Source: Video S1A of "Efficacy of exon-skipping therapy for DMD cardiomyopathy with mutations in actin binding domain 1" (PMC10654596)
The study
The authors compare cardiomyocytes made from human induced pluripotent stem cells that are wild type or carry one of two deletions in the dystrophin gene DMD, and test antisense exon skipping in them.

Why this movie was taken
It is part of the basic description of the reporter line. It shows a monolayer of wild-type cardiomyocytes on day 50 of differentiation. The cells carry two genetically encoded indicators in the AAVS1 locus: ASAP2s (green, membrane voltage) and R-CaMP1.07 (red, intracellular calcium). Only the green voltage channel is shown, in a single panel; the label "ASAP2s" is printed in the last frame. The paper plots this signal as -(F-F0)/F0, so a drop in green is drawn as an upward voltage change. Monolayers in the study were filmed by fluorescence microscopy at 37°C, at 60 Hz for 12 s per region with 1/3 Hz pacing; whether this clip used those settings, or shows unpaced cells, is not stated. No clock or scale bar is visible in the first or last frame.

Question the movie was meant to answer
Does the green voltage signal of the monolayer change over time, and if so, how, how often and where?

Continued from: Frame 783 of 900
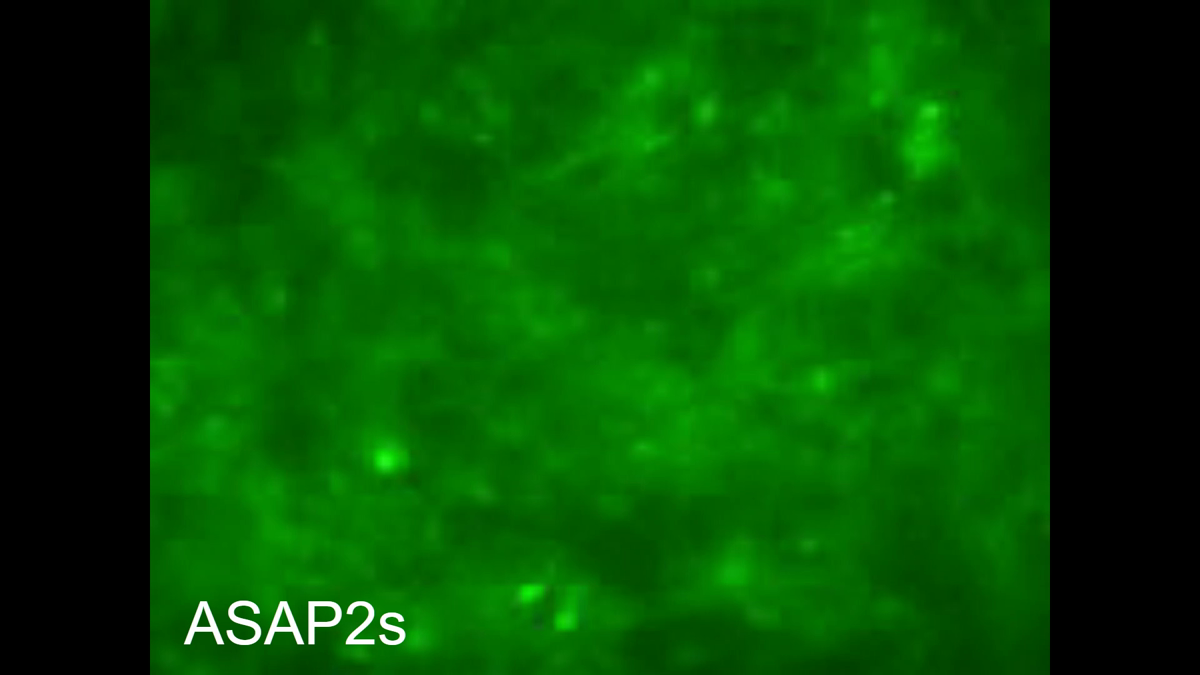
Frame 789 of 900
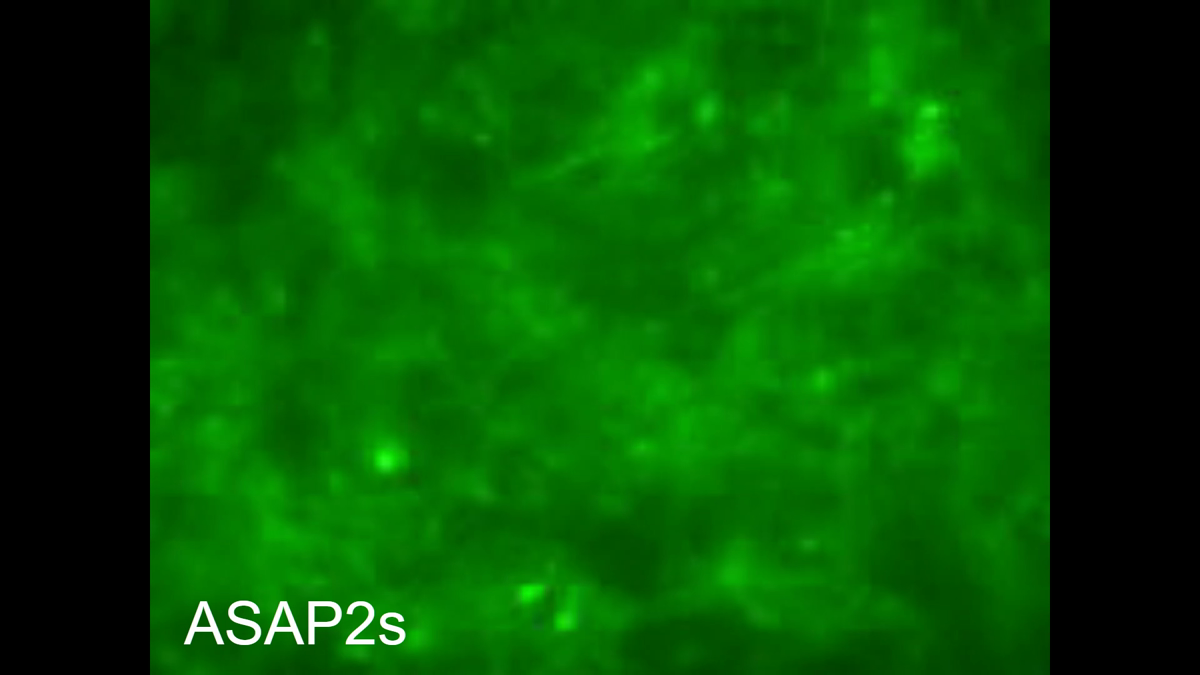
The wild-type sheet almost completes its fourth repolarization, and the membrane is close to rest. ASAP2s brightens strongly across the monolayer, from a little over 40% recovered at frame 783 to more than 90% at 789, so half of the whole swing is regained in six frames. The elongated patches and the sheet around the isolated bright spot both recover, while the spot itself hardly changes. No region clearly finishes first, as expected if gap junctions keep neighbouring voltages close together.

Half recovery comes about 38 frames and 90% recovery about 43 frames after the upstroke, within about a frame of the earlier beats, so action potential duration shows no meaningful drift over the clip. As the delayed-rectifier potassium current drives the voltage down, inward-rectifier channels probably reopen and help complete the return.

The cells are still contracted, with clumps and patches displaced although the voltage is nearly back, so relaxation should follow. At this rhythm the next upstroke would come near frame 950, after the clip ends.

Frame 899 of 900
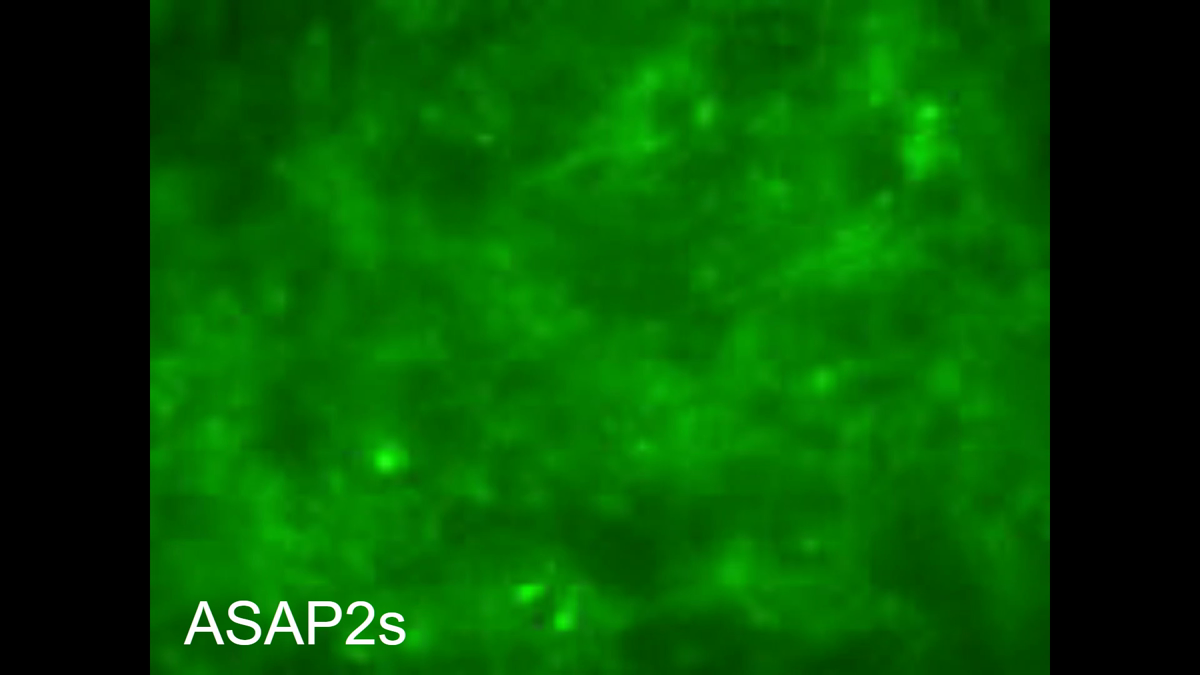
The wild-type sheet relaxes from its fourth contraction and then rests through the end of the clip. The clumps and patches slide back to their resting positions by about frame 850, roughly 100 frames after the upstroke, as after each earlier beat. ASAP2s is fully recovered by about frame 793, and no new beat appears by 899; only the usual slow sinking of well under 1% follows. Another plateau of about 40 frames would have been caught, though a small or brief afterdepolarization could be missed. Inward-rectifier potassium current probably holds the cells near rest.

Overall, the sheet fires four nearly identical action potentials, 202, 202 and 206 frames apart, each across the whole visible monolayer with no resolvable leading region and each followed by a contraction that outlasts it about twofold. That fits strong electrical coupling, stable repolarization and working excitation–contraction coupling. The slightly longer last interval leans toward spontaneous beating, but pacing is not excluded: 60 Hz for 12 s would give 720 frames, not 900, so the clip's length does not settle its timing.

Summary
This day-50 wild-type monolayer works as one electrically and mechanically coupled sheet that alternates between long rests and beats. ASAP2s dims when the membrane depolarizes, and it dims across the whole visible sheet four times, reaching half its drop near frames 135, 338, 540 and 746. The average drop is about 11%, most of it within two to four frames, which suits regenerative sodium current. The plateau slopes gently, probably sustained by L-type calcium current, then recovery speeds up as delayed-rectifier potassium current probably takes over. Depolarization lasts 38–39 frames at half height and 43–44 frames to 90% recovery in every beat. Each upstroke is followed by contraction: clumps and patches shift over about 20 frames, stay displaced after the voltage has recovered, and return about 75–105 frames after the upstroke. The clip opens during the relaxation of an earlier beat. Gap junctions probably synchronize the cells. At 60 Hz, which is unconfirmed, beats would be about 3.4 s apart and depolarization about 0.6–0.7 s.

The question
Yes, the voltage signal changes over time, in four nearly identical cycles of rapid dimming, a sloping plateau and slower recovery. Intervals are about 202, 202 and 206 frames. All visible regions of the sheet take part, reaching half their drop within about one frame of each other; the larger bright clumps dim too, and only the isolated bright spot barely responds. The clearest evidence is frames 133–137, 335–339, 537–541 and 743–747 for upstrokes, and 171–179, 369–383, 571–587 and 777–791 for recovery.

The movie clearly answers whether, how and where, and gives frequency clearly in frames. The rate in seconds is only partly answered, because there is no clock. A separate calcium clip of the same field beats about 224–227 frames apart. If both clips share one frame rate, that difference and the longer last interval here favour spontaneous beating over fixed pacing. Absolute voltage and conduction direction remain unresolved.

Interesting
1. Contraction outlasts depolarization about twofold in all four beats. Slow calcium removal is the likely reason: in the separate R-CaMP1.07 clip of this field, calcium peaks about 37 frames after its rise begins and is still at half its peak near 71 frames, and in other ventricular-like iPSC-derived cardiomyocytes the calcium transient lasts about 2.4 times as long as the action potential (PMC6078349). I am confident of the movement and its timing, less so of the cause. Simultaneous voltage, calcium and motion tracking, with a myosin inhibitor such as blebbistatin as control, would test it.

2. The sheet spends about one fifth of each cycle depolarized. Between beats ASAP2s sinks very slowly, by about a twentieth of the action potential's swing, and part of this resets after each beat. Bleaching explains only some of it; the rest could be slow diastolic depolarization or slow sensor settling. My confidence in a voltage cause is low. In dense iPSC-cardiomyocyte cultures, blocking inward-rectifier-like current with barium raises spontaneous rate (PMC7789971), so patch clamp with and without barium would test how well that current holds these cells at rest.

3. The isolated bright spot dims by only about 4%, no more in absolute terms than the sheet around it, yet it is carried along with each contraction. It may be a dead cell or sensor trapped inside a cell, moved passively by its neighbours; near-saturation could also hide a response. I am fairly confident of the difference, less so of its cause. Viability dye, a membrane stain and shorter exposures would separate these.

